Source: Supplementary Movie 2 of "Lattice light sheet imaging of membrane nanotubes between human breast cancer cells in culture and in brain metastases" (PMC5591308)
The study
The authors image membrane nanotubes, thin (under 1 µm) membrane extensions between separated cells, in a human breast cancer line (MDA-MB-231Br2), in culture and in brain slices from a mouse metastasis model.

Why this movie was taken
It belongs to the culture experiments. Live cells on a coverglass, in culture medium at room temperature, stably express GFP targeted to the plasma membrane by a palmitoylation sequence; no drug or other treatment is described for this movie. The single greyscale channel is GFP, so brightness reports labelled membrane. The single panel is a 3D reconstruction in a perspective box, built from diagonal light-sheet slices. The thin strands linking cells are the nanotubes. The scale bar is 3 µm. The printed clock runs from 0:01 to 17:20, probably minutes:seconds, though units are not stated; the frame interval is not given. The file has 150 frames, about 86 distinct, so some repeat.

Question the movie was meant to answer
Does the GFP membrane label along the nanotubes change in distribution over time, and if so, how?

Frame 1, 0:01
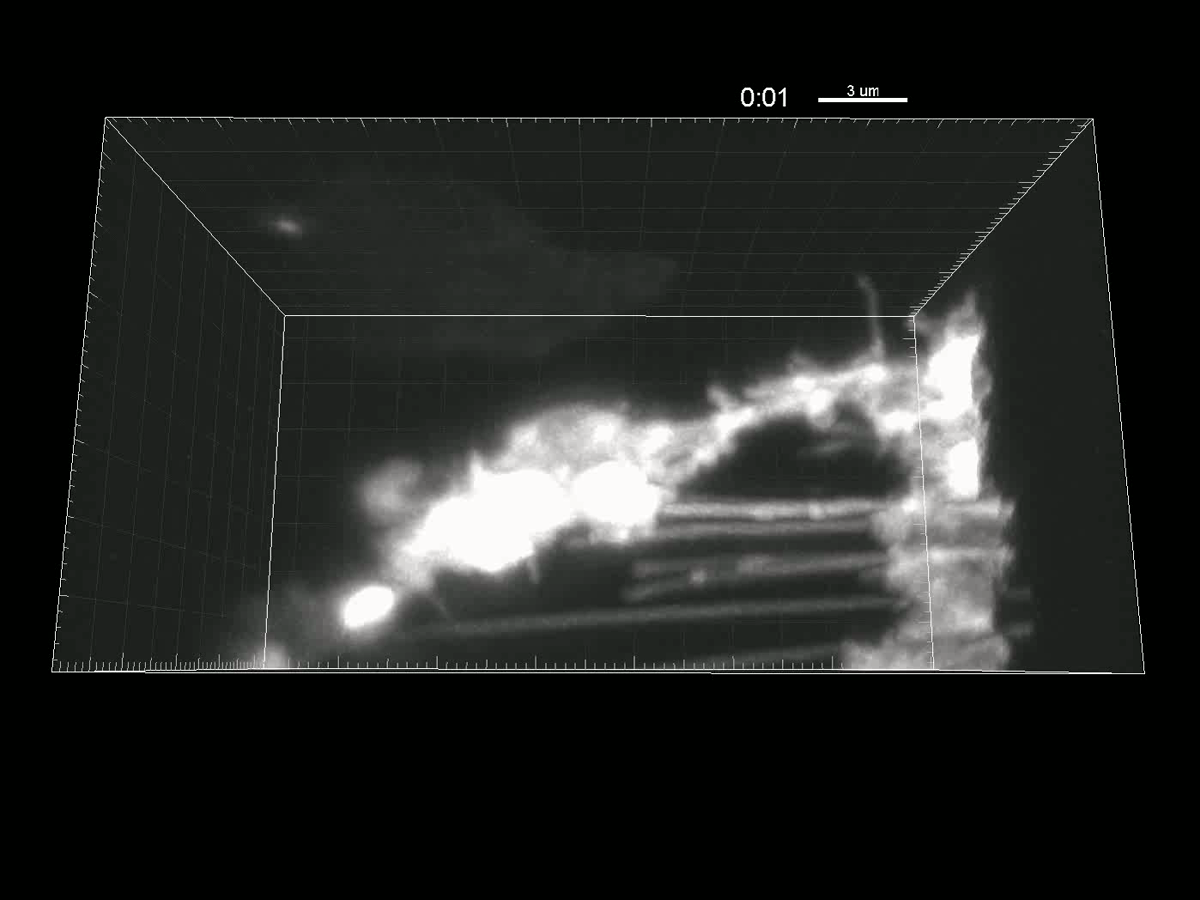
Two neighbouring breast cancer cells, or parts of them, are joined here by a set of membrane nanotubes. The GFP is held by palmitate in the inner leaflet of the plasma membrane, so it outlines the tubes but does not show whether their interiors connect to both cells. In other work such tubes usually contain actin, sometimes microtubules, and can carry vesicles or organelles (PMC7226329). They can form when a protrusion reaches a neighbour or when touching cells move apart. Label could move along them by diffusion in the membrane, by flow, or as packets inside or on the tube.

At the start, several nearly parallel tubes extend from the ruffled, spiky cell margin toward the brighter cell region opposite, straight enough to suggest tension. The lowest grazes the floor of the recorded volume. Two middle strands converge, but their far ends stop bluntly before the brighter cell, perhaps cut by the volume's edge. Short stubs beyond the ruffled region lie in line with several tubes, so these may run past or under that cell instead of ending at its margin.

A thicker, lumpy bridge arches above and bears a fine, filopodium-like projection that reaches no partner. The uppermost tube carries two faint beads and a middle strand a small bright swelling, perhaps vesicles or local membrane reserves. Whether they travel is what the movie can test. The saturated bright masses would hide changes within them.

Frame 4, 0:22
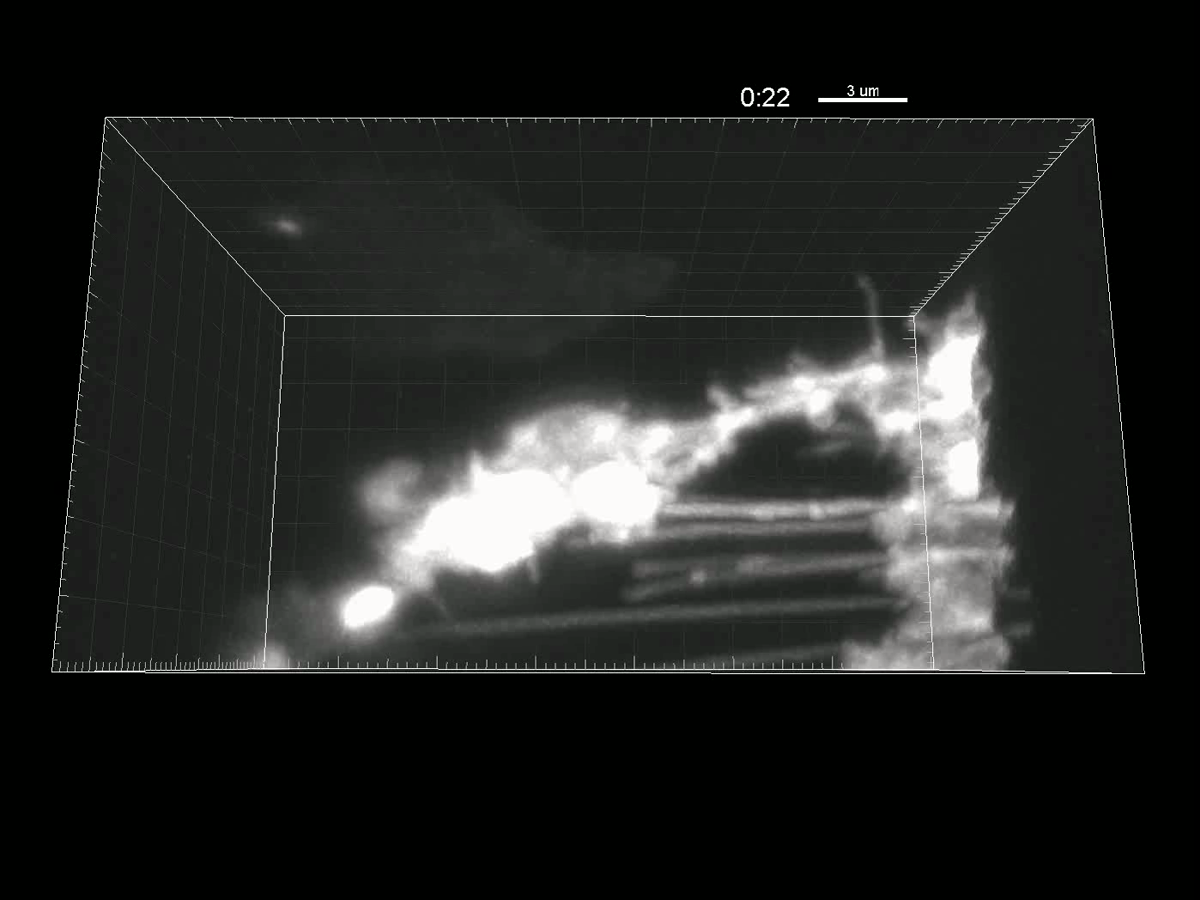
The nanotubes and both cell regions show no visible change over these 21 seconds. The small swelling on the faint middle tube keeps its place, the tubes stay straight, and even the free, filopodium-like projection on the upper bridge holds the same bend.

This is weak evidence that the membrane is at rest. A thin projection with one free end would normally be expected to jitter at least slightly, so the same recorded volume is probably being shown while the clock runs on. If so, the swelling has not yet been tested for movement. If these are separate volumes, it is not being carried along at typical motor speeds, since even a few tenths of a micrometre per second would have shifted it by several micrometres. Steady brightness would not rule out diffusion either, because palmitoylated GFP can exchange along an evenly labelled tube without altering its overall distribution.

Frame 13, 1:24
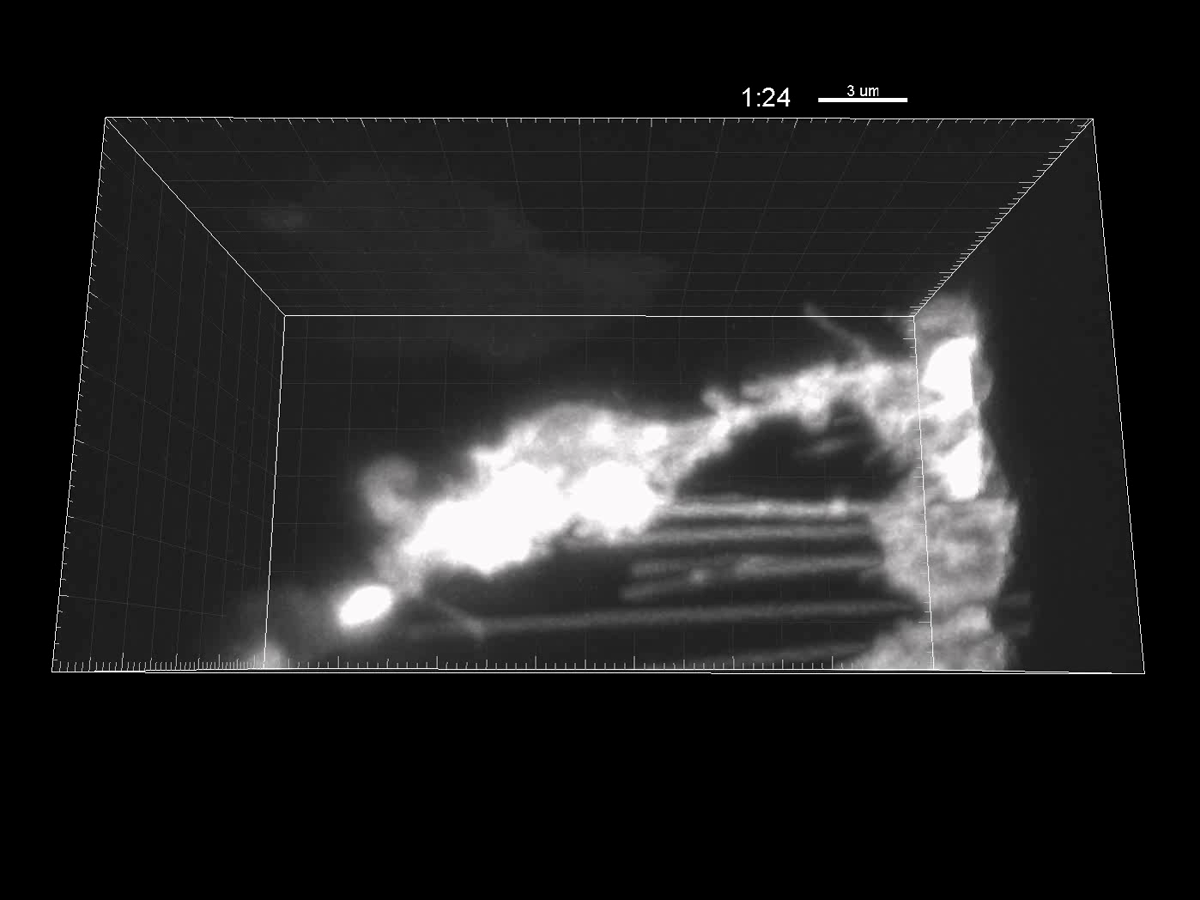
The cells' membrane is remodelling while the nanotubes stay anchored and straight. The free filopodium-like projection has swung over to lean toward the brighter cell region. A spike from that region, shorter and fainter at the start, has lengthened and meets the lower tube with a bright tip, though apparent contact could be overlap in depth. The opposite margin has become a broader, smoother sheet, probably through actin-driven ruffling.

Label has also shifted on the uppermost tube: a faint bead now appears brighter and about 0.7 µm nearer that margin, while another bead behind it and the middle tube's swelling hold their places. If it is the same bead, membrane or cargo is moving locally, not the whole tube sliding. A new bead, or a swelling formed by membrane flow, would look similar.

These changes appear together between 1:03 and 1:10, supporting repeated display of one volume before then. They may have built up over about a minute, giving only a rough net speed near 0.01 µm/s; faster back-and-forth travel would be missed.

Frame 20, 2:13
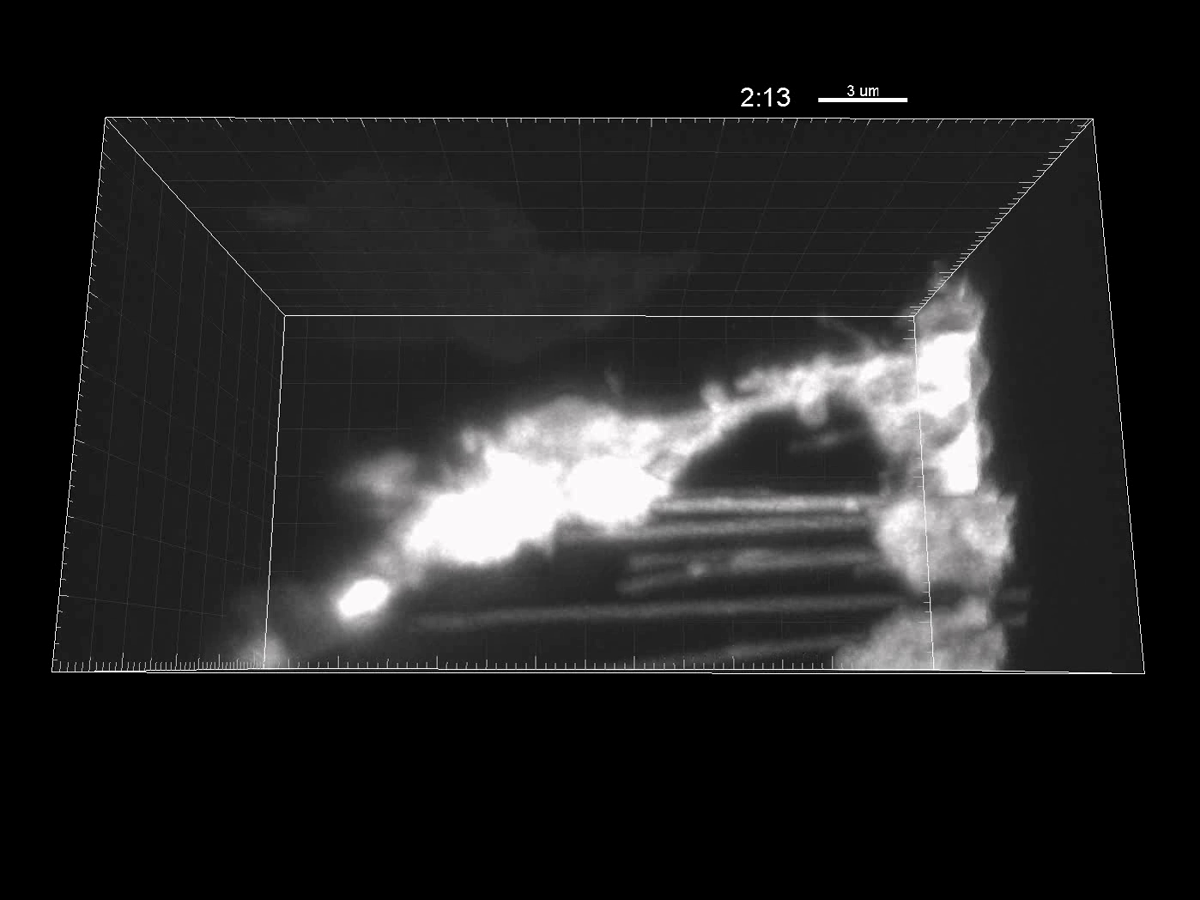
The membrane bead on the uppermost nanotube seems to be continuing toward the ruffled cell margin. It now lies roughly 0.45 µm closer, while the swelling on the middle tube stays put, which argues against drift of the whole sample. Two displacements in the same direction favour one travelling bead over a new one, though volumes this far apart cannot prove identity. The fainter bead behind it has blurred into a more even tube, perhaps by spreading of its membrane.

The cells held still until at least 1:52, so the updates are probably about a minute apart and the bead's net speed is again near 0.01 µm/s. That is much slower than typical sustained motor runs and fits slow actin or membrane flow, or intermittent transport.

The margin facing the tubes has rounded into a brighter lobe, and the opposite cell's spike near the lower tube is gone, consistent with retraction. The tubes remain straight and attached through this remodelling.

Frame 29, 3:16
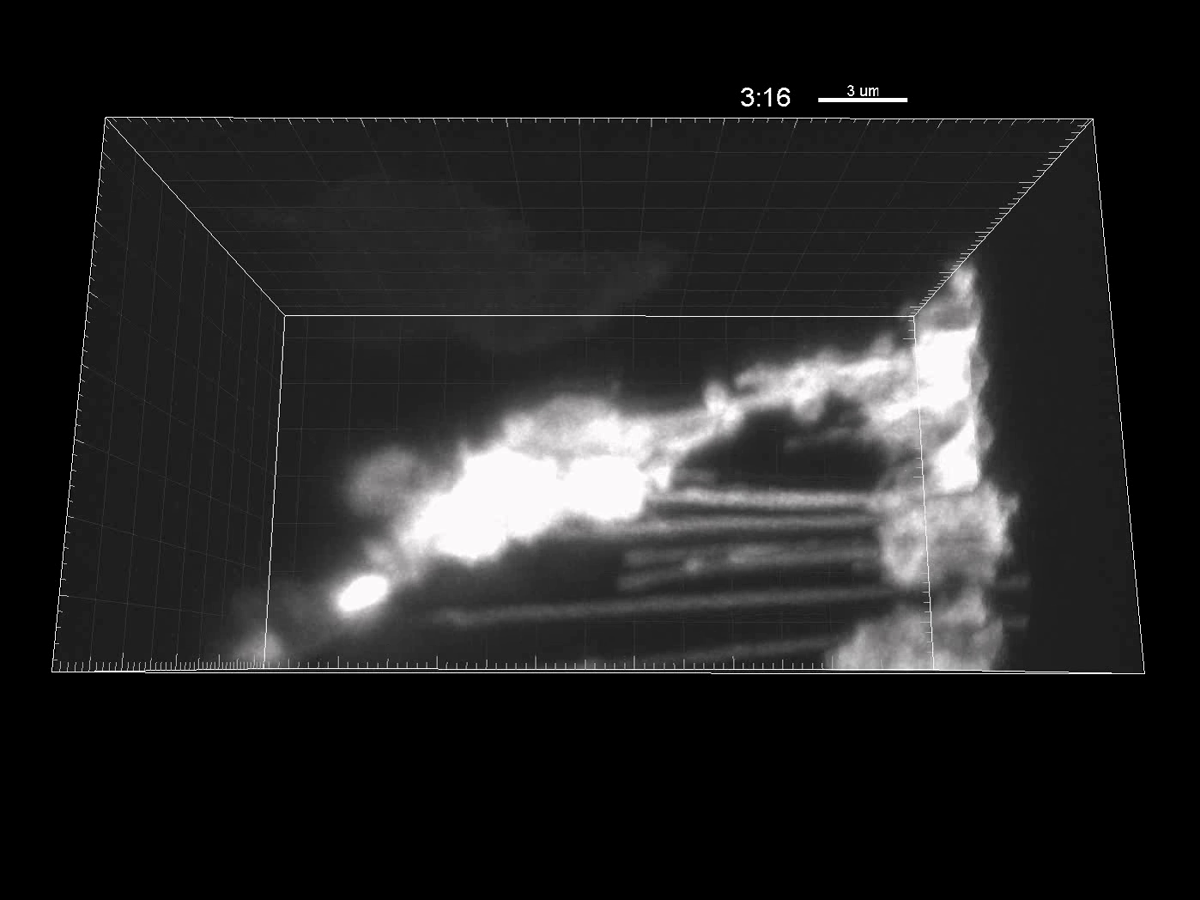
The bead on the uppermost nanotube has probably reached the ruffled cell. At 2:13 it lay less than 1 µm from that margin and heading toward it; now that end of the tube is nearly even. At its earlier net speed, about a minute would have been enough to arrive. It could have merged with the cell's membrane, passed beneath the lobe or flattened into the tube, and no volume catches it at the junction, so delivery is not shown. Nearer the brighter cell, the same tube now bears two broad, brighter patches, perhaps new membrane or cargo entering. The middle tube's swelling still holds its place, so label is redistributing tube by tube.

The receiving lobe has become patchier, with a brighter rim around dimmer membrane, as if a ruffle were opening or folding. The thin projection on the upper bridge is no longer visible, probably retracted or folded back. The brighter cell's edge has also reshaped, and the uppermost tube's end there has shifted slightly while staying taut, suggesting that its anchorage moves with the cell surface. The cells looked unchanged until at least 3:02, again fitting roughly one volume per minute.

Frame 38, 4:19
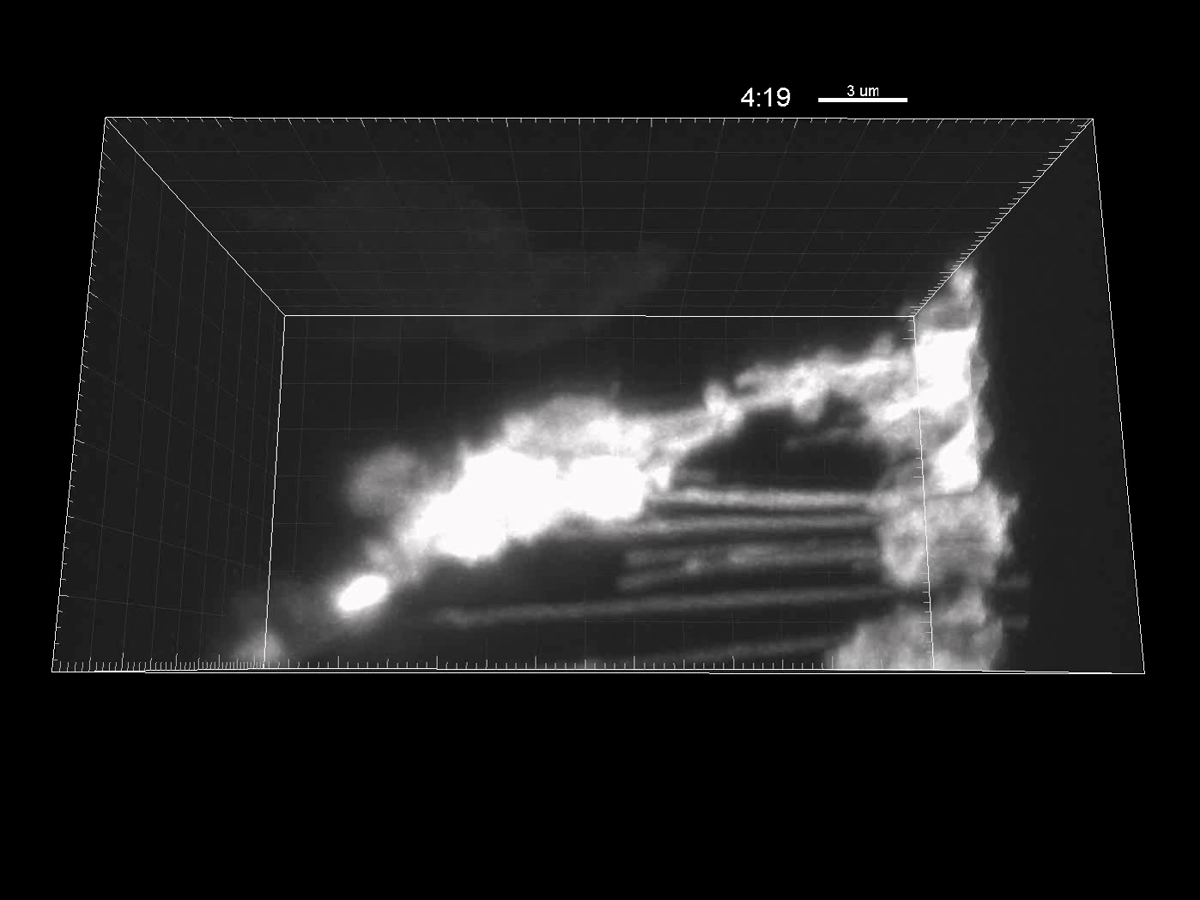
The cells and nanotubes show no visible change over this minute. The uppermost tube remains nearly even, the middle tube keeps its swelling, and the patchy lobe holds every fold and bright edge. Even the fine free strand beneath the upper bridge stays exactly where it was. Active ruffles and a free membrane projection would be unlikely to freeze so completely after remodelling in each of the previous updates, so this is probably the 3:16 volume still on display, not a pause in the cells' activity.

The interval therefore adds no test of whether the travelling bead merged with the ruffled cell or flattened into its tube, and it does not strengthen the case that the middle swelling is stationary. If the same volume has been held throughout, the spacing is slightly more than a minute, which leaves the bead's rough net speed near 0.01 µm/s.

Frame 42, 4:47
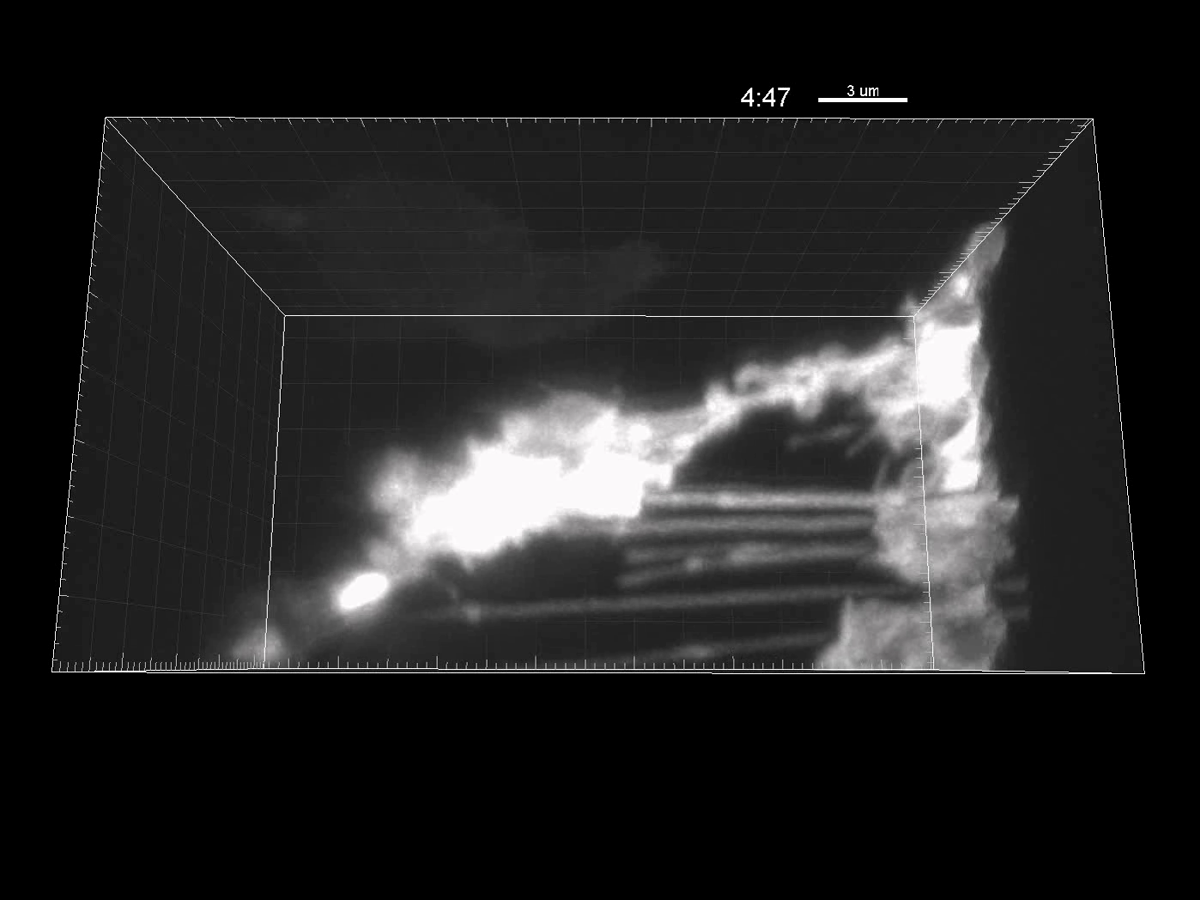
New packets of label stand out on three of the nanotubes as the cells remodel. On the uppermost tube, a concentration lies about 5 µm from the ruffled margin, nearer the brighter cell. It is too far back to continue the bead last seen close to that margin. It lies near the two patches seen on this stretch at 3:16, so one of them has probably sharpened or advanced.

On the lower tube, a compact bead sits where a fine spike from the brighter cell meets it. A spike met nearly the same place at 1:24, so this edge probably extends and retracts repeatedly and may hand membrane to the tube, but contact or fusion cannot be judged. On the lowest tube, just above the floor of the recorded volume, another packet has appeared roughly 4 to 5 µm from the ruffled cell. The middle tube's swelling has again kept its place.

The lobe facing the tubes has lost its bright rim and evened out, while the margin below has spread into a broader sheet, consistent with actin-driven ruffling. All this appears between 4:19 and 4:26, then holds, supporting repeated display of the 3:16 volume.

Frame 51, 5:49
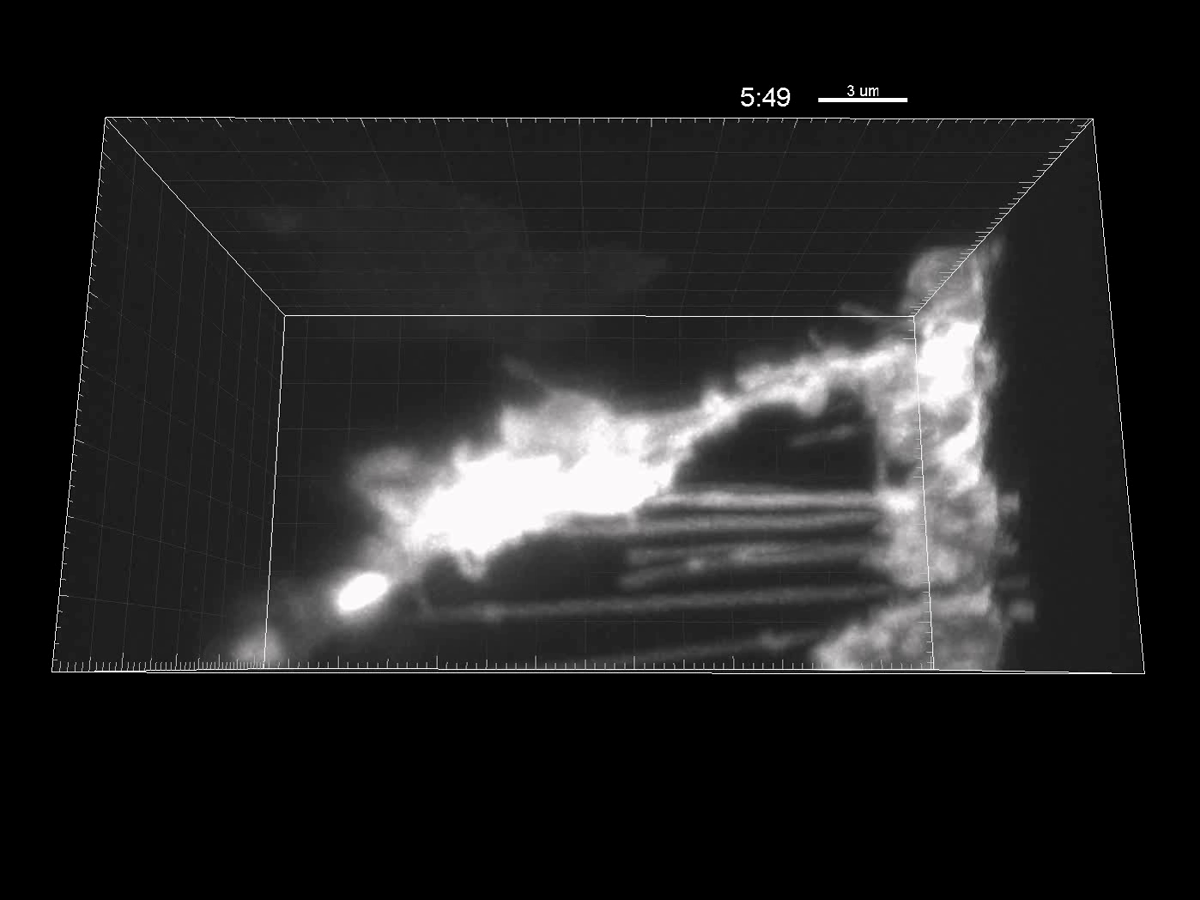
A packet on the lowest nanotube is moving toward the ruffled cell: its bead now lies about 2.4 µm farther along, a net speed near 0.04 µm/s over one update. The lower tube's bead has also moved the same way, by roughly 0.6 µm (0.01 µm/s), and lies clear of the brighter cell's spike, so it belongs to the tube and does not just mark contact. The middle tube's swelling still has not moved along its tube. Different speeds on neighbouring tubes argue against sliding of the whole set.

On the uppermost tube, the packet about 5 µm from the ruffled margin has broadened and edged slightly back toward the brighter cell, as expected if its membrane is spreading locally. The bright patch now at this tube's junction with the ruffled cell therefore probably formed separately, perhaps as a fold.

The ruffled cell is remodelling around that junction. A thin membrane strand now runs along its edge to the tube's base, framing a small gap, while a rounded sheet and fine spikes have appeared above and the lower margin has spread farther along the tubes. Actin-driven protrusion probably produces these shapes. These changes appear together between 5:21 and 5:28, again about a minute after the last update.

